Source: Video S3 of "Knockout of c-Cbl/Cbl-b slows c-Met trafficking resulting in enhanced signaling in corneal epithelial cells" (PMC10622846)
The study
The authors use CRISPR-Cas9 in immortalized human corneal epithelial cells (hTCEpi) to remove two E3 ubiquitin ligases, c-Cbl and Cbl-b, and test what this does to the c-Met receptor and to the cells' responses to its ligand, hepatocyte growth factor (HGF).

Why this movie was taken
It is one of four time-lapse movies of an in vitro wound assay. Cells were grown to about 95% confluency around a 2 mm silicone plug in a 6-well dish; after serum starvation the plug was removed, leaving a round cell-free area. The four conditions are presumably control (Cas9 only) or double-knockout cells, each without or with 50 ng/ml HGF. The file does not say which condition this is, so genotype and treatment are uncertain. Single panel, brightfield, 4x objective, no fluorescent marker. Images were taken every 15 min for 24 h; the printed clock runs from 0:00 to 24:00 (hours:minutes). Scale bar 500 µm.

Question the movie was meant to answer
How do the cells around the cell-free area behave over 24 h, and does the size of that area change, and at what rate?

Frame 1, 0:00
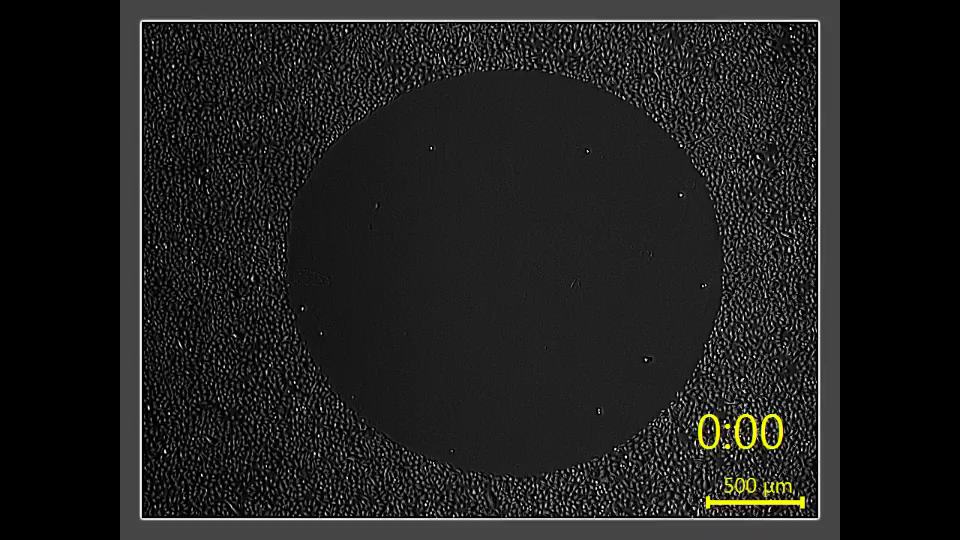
These human corneal epithelial cells form a near-confluent sheet, held together by cell-cell junctions and gripping the dish through integrin adhesions. On the eye, such a sheet reseals abrasions mainly by migration: cells at the margin extend actin-driven lamellipodia into the gap, cells behind follow, and division later restores cell numbers. HGF, made largely by stromal keratocytes and the lacrimal gland, drives this by activating the receptor tyrosine kinase c-Met, which signals through ERK and PI3K-Akt. In other cells, c-Cbl and Cbl-b ubiquitinate active c-Met and send it to lysosomes, ending the signal. Losing both ligases might therefore prolong signalling and speed closure, which is what the assay tests; this movie's genotype and HGF treatment are unknown.

Now the sheet is at its starting point. Small, densely packed cells end abruptly along a smooth, nearly circular margin about 2.1-2.2 mm across, matching the plug, and no leading protrusions or fingers are resolved. The plug excluded cells rather than scraping them away, so margin cells have gained a free edge with probably little damage, unlike in a scratch. The few bright specks inside are probably loose cells or debris, so closure must come from the surrounding sheet.

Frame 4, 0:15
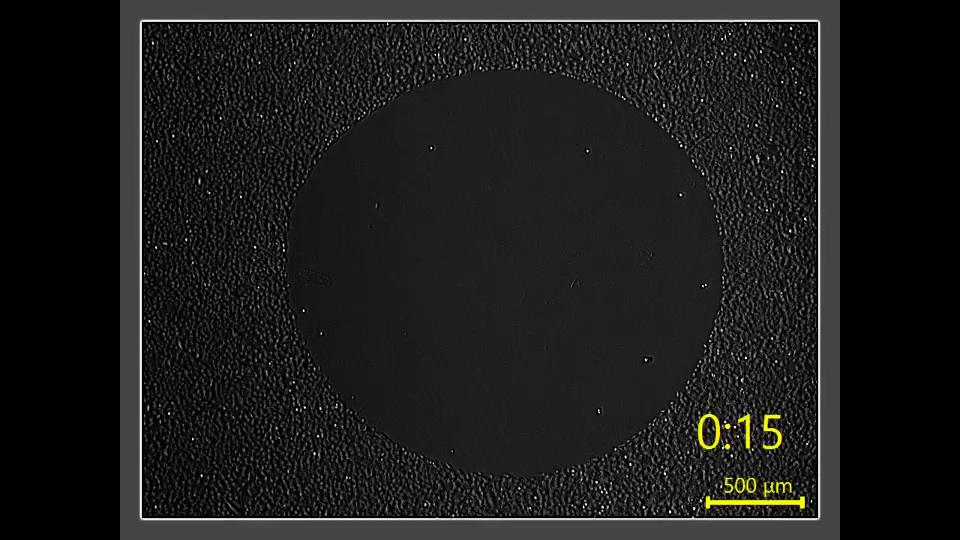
The sheet has not begun to close the gap: the margin keeps its outline, and the stationary specks beside it serve as reference points. Epithelial sheets often advance at 10-50 µm/h, only a few micrometres in 15 min, so a slow start would be barely detectable here.

The cells hold their places, so neighbour relations across the sheet are almost unchanged. What differs is their contrast: cells that were bright and sharply outlined now look dimmer and blend with their neighbours, far from the margin as well as beside it, so this is not a response to the free edge. The cells may have spread and flattened after contracting during washing and cooling, and if HGF is present c-Met could add to this through Rac-driven actin assembly within minutes. A small focus shift could look the same, although the specks in the gap stay sharp, so brightfield does not establish a shape change. Scattered round, bright cells now stand out; they could be mitotic, dying or loosely attached.

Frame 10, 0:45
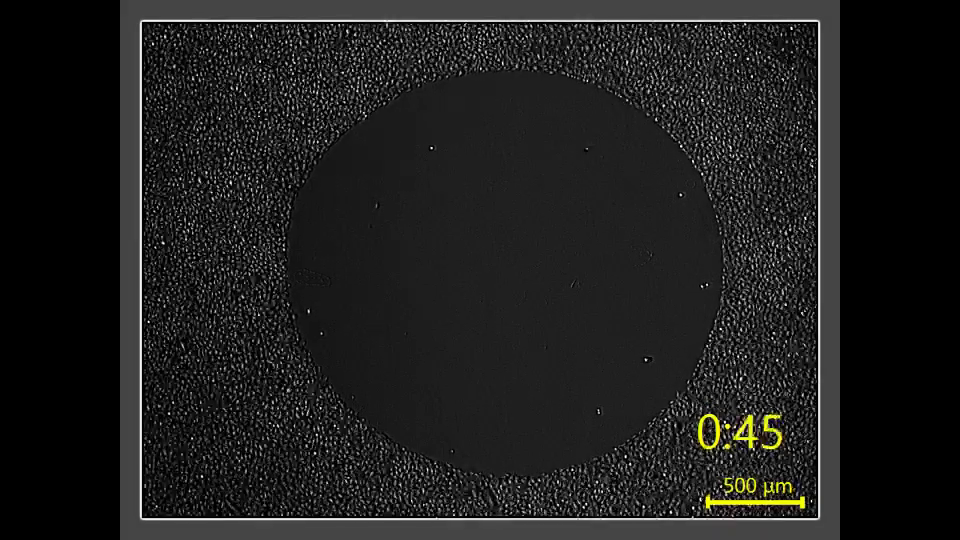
The sheet still has not begun to close, since the margin keeps its outline, but its cells are starting to stir. Between 0:15 and 0:45 the arrangement of cells becomes steadily harder to recognise from one 15-min image to the next, several hundred micrometres behind the margin as much as beside it. Cells that held their places at first are therefore beginning to shift or change shape everywhere at once, rather than in a wave that starts at the free edge. That points to a stimulus reaching all cells together, such as fresh medium or added growth factor acting through c-Met or EGFR, more than to a signal from the edge; which one is a guess.

Contrast across the sheet has recovered. Cells settling and flattening would not be expected to regain contrast within 30 min, so the earlier dimming was probably partly optical. The row of bright, beaded cells remains along much of the margin, and no lamellipodia are resolved.

One bright body beside the margin moved roughly 25 µm into the gap while its neighbour stayed put; it is probably a loosely attached cell crawling.

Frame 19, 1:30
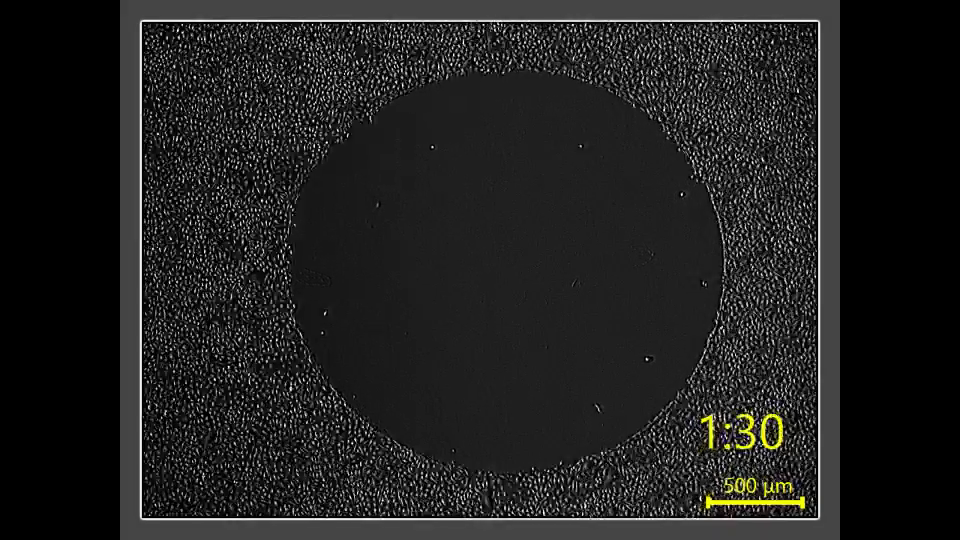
The whole sheet has become mobile before the gap starts to narrow. By 1:30 cells keep their arrangement so poorly over 15 min that little of the pattern can be matched, equally near the margin and at the edge of the view, while fixed marks in the gap stay still. In MDCK cells HGF raises speed rapidly, to a peak at about 2 h [PMC5379206], so c-Met is a plausible driver here, but serum-free medium change or EGFR ligands could also contribute.

The sheet is also turning its free edge into a migratory front. Along much of the margin, separate outlines have given way to a thin, continuous bright rim, and the upper-left margin is notched. The rim probably marks thin lamellipodia or ruffles; a contractile actin cable could look similar. Average inward shift is only about 10 µm, so movement within the sheet has not yet become net advance.

Some bodies in the gap are evidently living cells. The one at the left margin travelled about 80 µm inward while a neighbouring speck stayed still. A two-lobed body, probably a pair of attached cells, has drawn out into a rod. Such cells are too few to close the gap.

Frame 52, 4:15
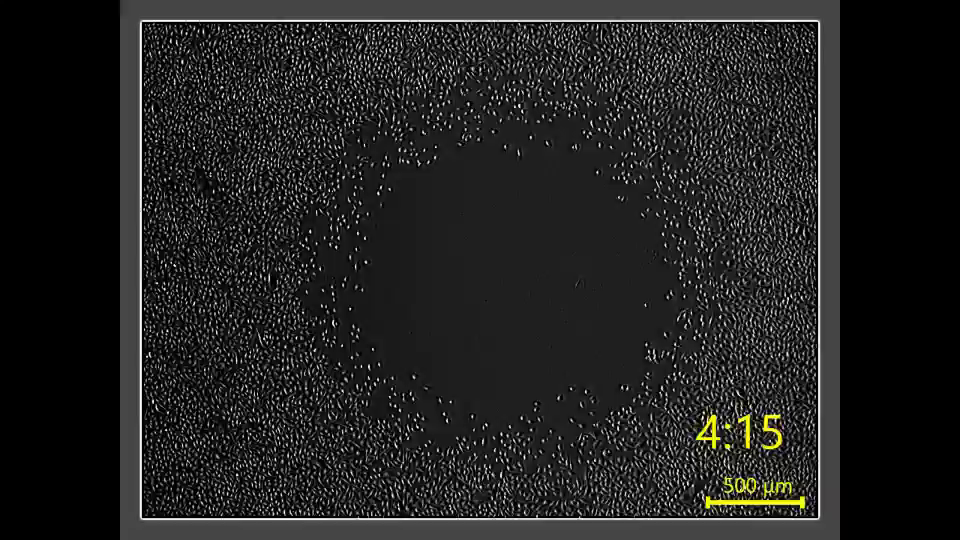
The epithelium has switched from holding its edge to rapid invasion, with its margin breaking up into loosely associated cells. The first cells separate from the upper-left, left and upper-right margin between 1:45 and 2:00, while parts of the right margin stay smooth until about 2:30; after that cells enter from the whole circumference. By 4:15 the cell-free core has shrunk from about 2.1 to 1.4-1.6 mm, and the front gains roughly 110-125 µm/h, well above the sheet rates I cited.

Dark spaces separate many of these cells, and this sparse band widens as more cells leave the former margin. So fast an advance cannot depend on division. Cells deep in the sheet remain just as restless, so the free edge seems to give direction to cells that are already mobile. The cells have probably weakened cadherin adhesion while Rac-driven protrusion and integrin turnover propel them. HGF, also called scatter factor, produces such dispersal through c-Met in other epithelia, so HGF treatment is plausible, but EGFR signalling could contribute and genotype stays open.

The two-lobed body in the gap separated into two cells at 1:45, probably a sister or attached pair moving apart. The rim's break-up weakens the contractile-cable reading and favours crawling.

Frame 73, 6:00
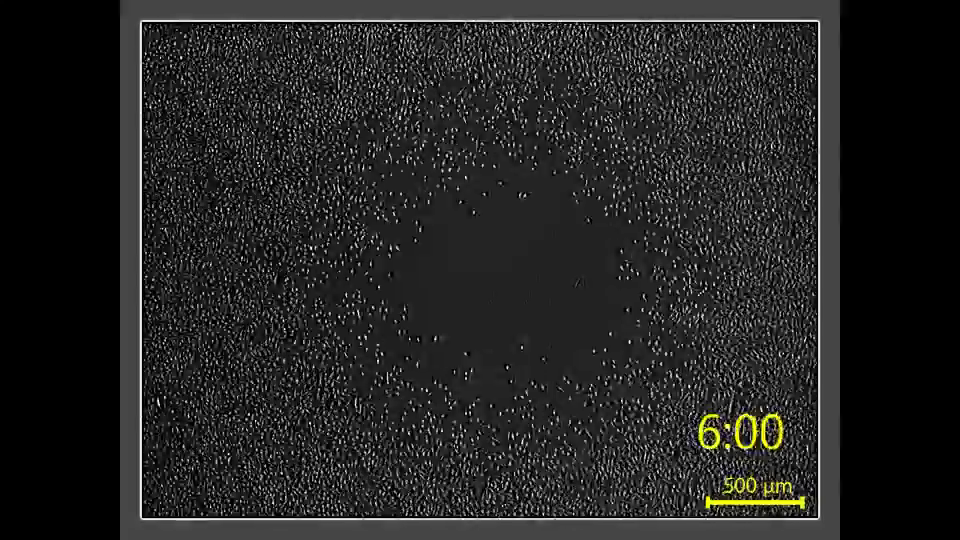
The cells keep invading at close to their earlier pace, and the loosening now reaches far back into the sheet. The cell-free core has shrunk from about 1.4-1.6 mm to 1.0-1.2 mm across, losing a little under half its area in 1.75 h. Its front advances about 100-110 µm/h from all sides, while a stationary mark in the gap rules out drift.

The step in density between the sparse invaders and the packed sheet has blurred into a gradient, with gaps opening among cells just behind the original margin. Cell density has fallen by roughly a tenth even toward the edge of the view, so cells several hundred micrometres back are also contributing. They move mostly as individuals rather than as cohesive fingers. Free space probably gives them direction: contact inhibits protrusion toward neighbours, so Rac-driven lamellipodia form on the open side. In other epithelia, ERK activity spreads backward from the edge and recruits followers; here cells at every depth were mobile before invasion began, so such a relay is not needed to start them, though it could still orient them.

The sustained speed suggests motility signalling has not noticeably faded at the front, as continuing c-Met or EGFR input would allow, but that cannot identify the genotype or treatment.

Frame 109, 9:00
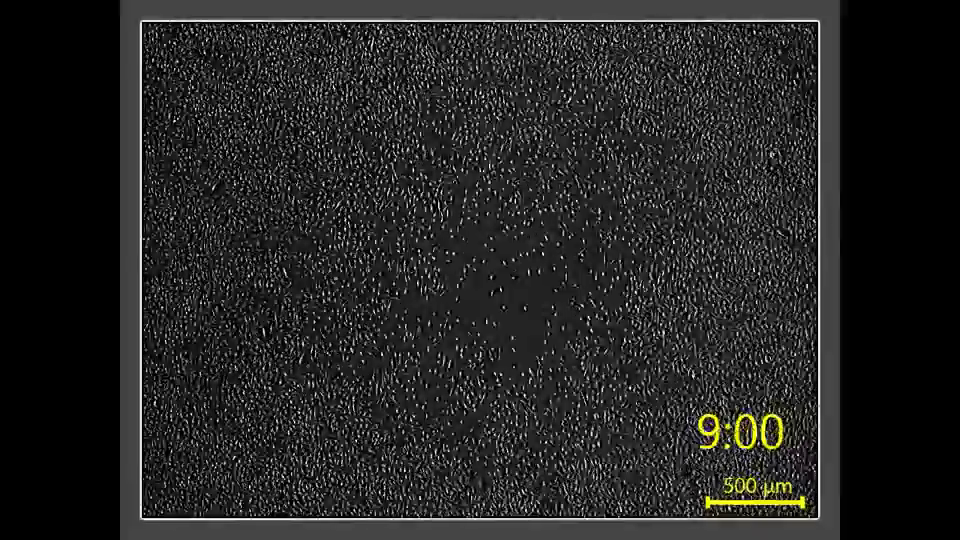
The invading cells have almost met across the gap, but they have colonised it as a scattered population rather than resealed it as an epithelium. The cell-free core shrinks from about 1.0-1.2 mm to an irregular patch of roughly 0.3-0.4 mm, so the front still averages a little over 100 µm/h with no clear slowdown.

The advance is no longer even: cells from the upper side pass the centre, while those below gain little, leaving the remaining space below centre. Local differences in cell supply or chance directional persistence could explain this; a fixed mark stays in place while visible, which argues against drift.

Behind the front the former gap fills in, although it still holds only about two-thirds of the surrounding sheet's density. Since 0:00 the visible sheet has thinned by only about 15%, which supplies well under half of the cells now inside. Others have probably crawled in from beyond the view, and division may add some, but neither is resolved. Toward the edge of the view the sheet begins to settle, its cells holding their arrangement a little better between images, while cells in the former gap remain fully mobile. Many gaps persist, so cadherin junctions have probably not re-formed widely.

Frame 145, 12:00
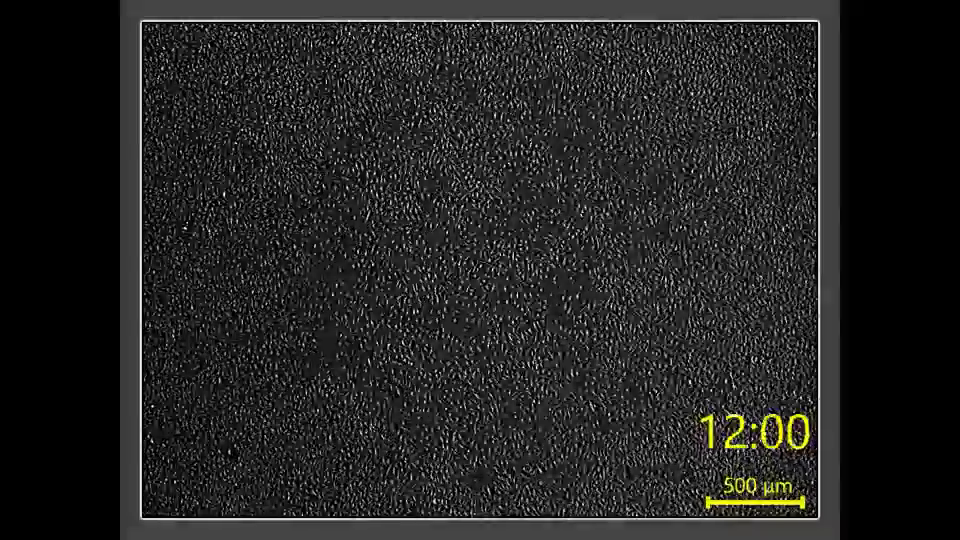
The cells have now closed the gap by crowding into it from all sides, completing coverage while remaining a loose population. The last open patch below centre is broken up by entering cells by about 10:00. Its remnants fill between roughly 10:30 and 11:30, and by 12:00 no cell-free core remains. From the first departures near 2:00, cells crossed the roughly 1 mm radius at a little over 100 µm/h on average.

The former gap reaches about 80% of the surrounding sheet's density. Cells inside it still change places so fast that their arrangement is not recognisable after 15 min, so contact has not yet stopped them. The sheet outside is clearly calming, and it does so while less dense than at the start, when its cells became mobile; crowding alone therefore does not explain the slowing, and fading motility signalling is a plausible cause. Small sparse patches lie off centre, including one near the former left margin, where cells probably left faster than followers replaced them.

Persistent spaces argue against a fully resealed epithelium, though thin lamellae bridging them would be hard to see. A c-Met response fits the earlier scattering, but without the matched conditions it remains a guess.

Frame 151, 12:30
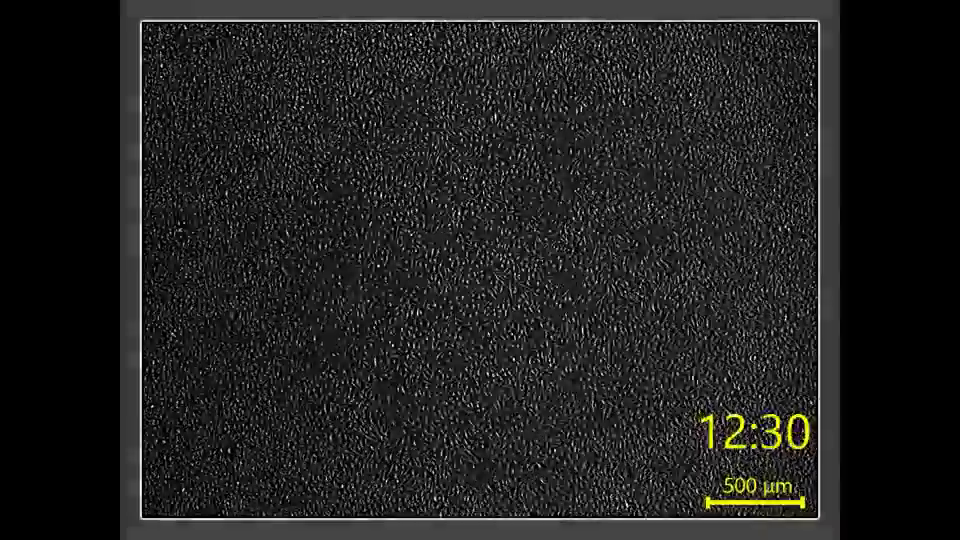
The cells have entered a phase of local rearrangement: with no cell-free core left to invade, they shift among themselves and coverage barely changes. The sparse patch near the former left margin becomes less distinct as cells appear within it, while looser areas right of centre and toward the upper side persist with altered outlines. This fits cells still crawling into nearby openings, with Rac-driven protrusions probably favoured where neighbours are absent, but half an hour is too short to establish a trend toward even density.

Spaces remain between many cells both inside and outside the original gap, so closure has not quickly restored a compact sheet. Cadherin junctions may still be weak or short-lived, as continuing c-Met or EGFR signalling could cause, although thinning of a fixed number of cells over a larger area would also leave spaces. Individual tracks and divisions cannot be followed reliably at this magnification and 15-min sampling.

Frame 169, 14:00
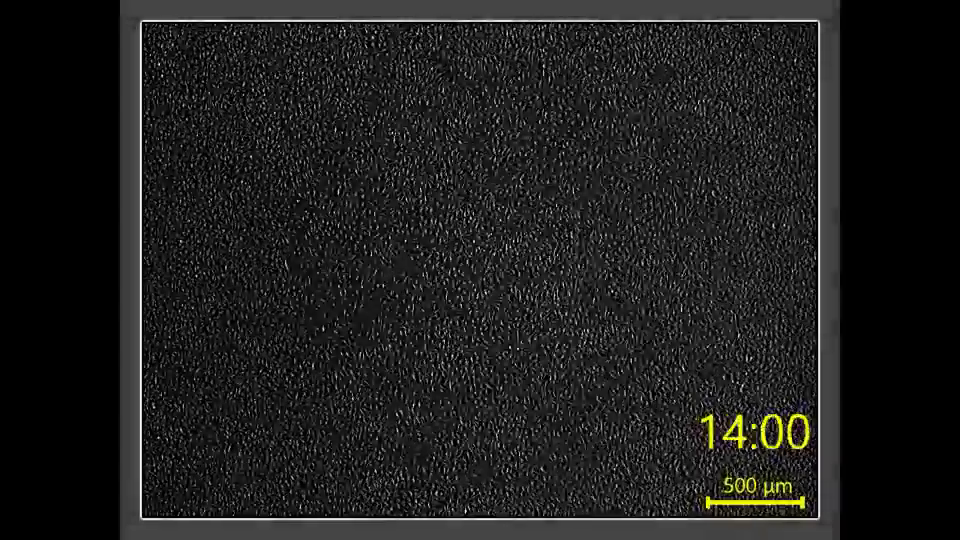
The cells now behave differently inside and outside the former gap. In the surrounding sheet most cells keep their places over 15 min, so that part has largely settled. Inside, cells still exchange places faster than the images can follow, although a first sign of slowing appears by 14:00. Coverage stays complete while individual openings move and change shape.

Looser areas right of centre and toward the upper side mostly break up as cells enter them, so density becomes more even there. Left of centre, a sparse region persists around the former left margin and extends inward, so its fading at 12:30 was local reshuffling. The left side may simply have received fewer followers after its cells moved inward.

With neighbours on all sides, contact inhibition probably redirects protrusions repeatedly toward whichever small space is open, and one cell filling a space opens another behind it. Cells in the former gap have more open space around them than the sheet does, which could keep them moving longer; signalling that fades at different times in the two places is an alternative. No net gain in cell number is evident.

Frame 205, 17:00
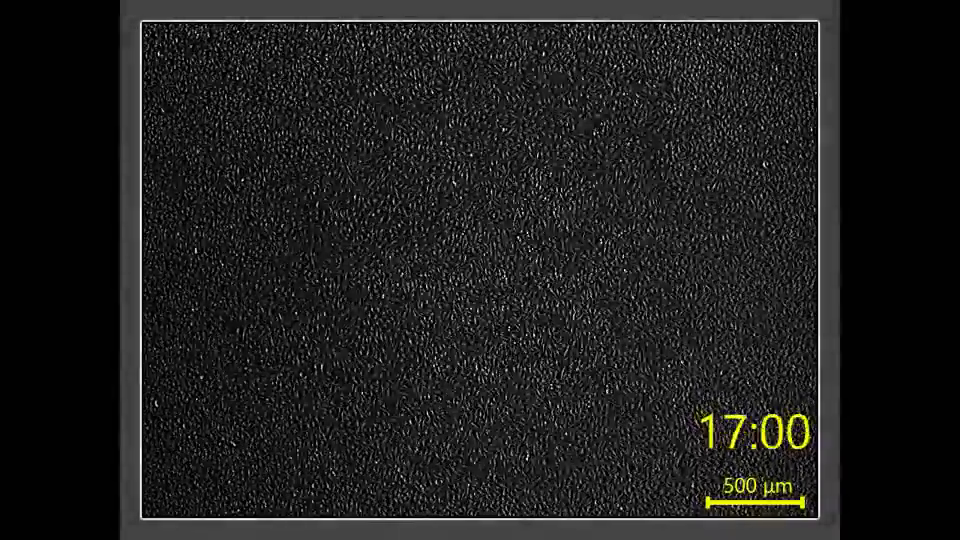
The cells are evening out their density while slowing down, without reopening the gap or visibly knitting into a compact epithelium. The sparse region around the former left margin is still recognisable through about 16:30, but by 17:00 it is broken into smaller openings with cells between them. Elsewhere small openings come and go at shifting positions, so cells are still exchanging places, but many now hold their arrangement for 15 min where at 12:00 almost none did. The surrounding sheet has become quieter still.

This levelling took hours, whereas invasion crossed the whole radius in about eight. With cells on every side, contact inhibition probably leaves few sustained free edges, so crawling spreads cells less efficiently than the earlier inward march. Reduced motility adds to this; it could reflect fading c-Met or EGFR signalling, re-forming contacts, or both.

The number of recognisable cell bodies rises by about 5% from 14:00, in the former gap and in the sheet around it together. Cells moving from one to the other would not raise both. Division is therefore a likely contributor, with immigration from beyond the view possible, though no individual mitosis is resolved.

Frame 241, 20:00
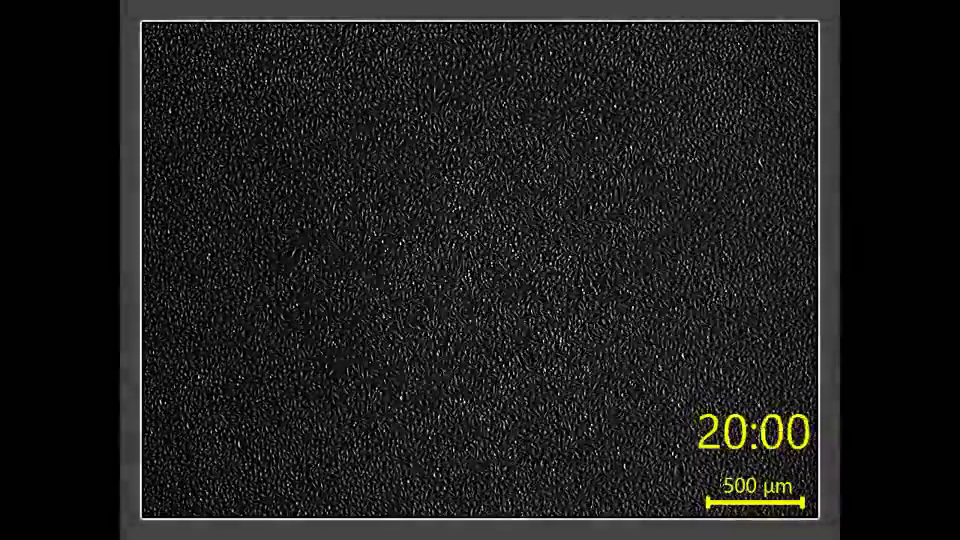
The cells keep the gap covered and go on reshuffling, more slowly than before. Right of centre, the openings present at 17:00 and 18:30 fill while others appear nearby, and by 20:00 that area looks more uniform. Looser pockets remain along the former left margin, but the left and right halves of the former gap now hold nearly equal numbers of cells. The left looks sparser than it is because it has been dimmer since the start, including the bare dish.

Openings that form and fill within about 30-60 min, and an arrangement that becomes unrecognisable within an hour, show that cells are still motile 8 h after closure. Over 15 min, however, about half of the local groupings persist. Movements probably cancel out, because neighbours on every side leave no lasting free edge to orient Rac-driven protrusion.

Cell density goes on rising slightly both inside the former gap and around it, so division probably adds cells. The former gap stays at about 87% of the sheet's density. Many cells remain visibly separate, so a compact epithelium has not clearly re-formed. Continuing c-Met or EGFR signalling could keep junctions weak, but low cell density alone could also explain this.

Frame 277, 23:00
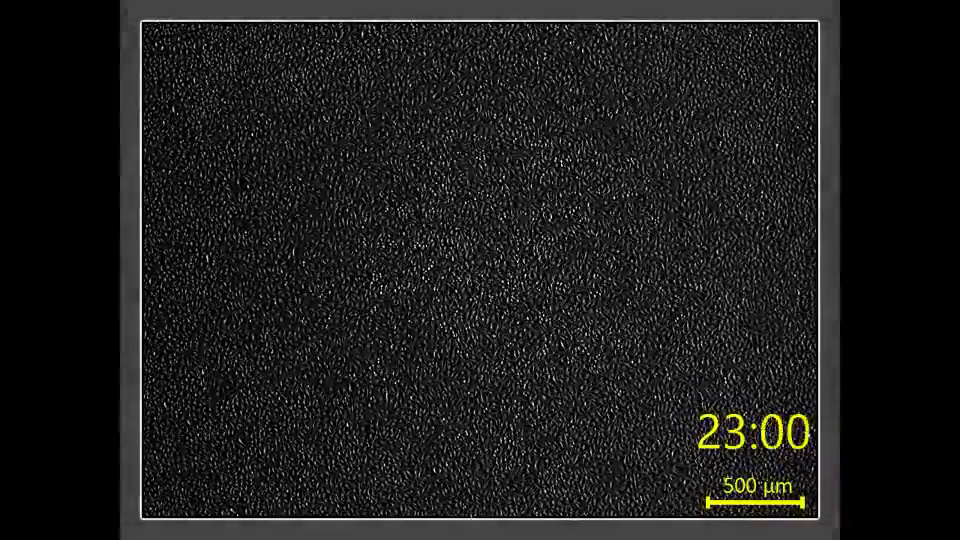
The cells are now spread more evenly and are quieter, while coverage stays complete. The looser pockets left of centre, still evident at 20:00-20:30, break up as cells enter them from about 21:30, and by 23:00 only faint ones remain. Inside the former gap most local groupings now survive for 15 min, close to the calm of the surrounding sheet, so the cells that moved longest are also settling.

Right of centre, a small opening seems to stay in roughly the same place from 21:00 to 22:30 before becoming indistinct at 23:00. Some openings thus last longer than the 30-60 min I gave at 20:00, as slower neighbours would allow, or because flat, low-contrast cells already occupy them.

Recognisable cell bodies increase by about 4-5% from 20:00, mainly inside the former gap, which reaches roughly 90% of the sheet's density. The sheet does not thin in exchange, so crawling down a density difference is not the whole explanation and division probably contributes. The cells remain individually distinct, so re-formation of a compact, junction-sealed epithelium is still not demonstrated, and neither genotype nor HGF treatment can be inferred.

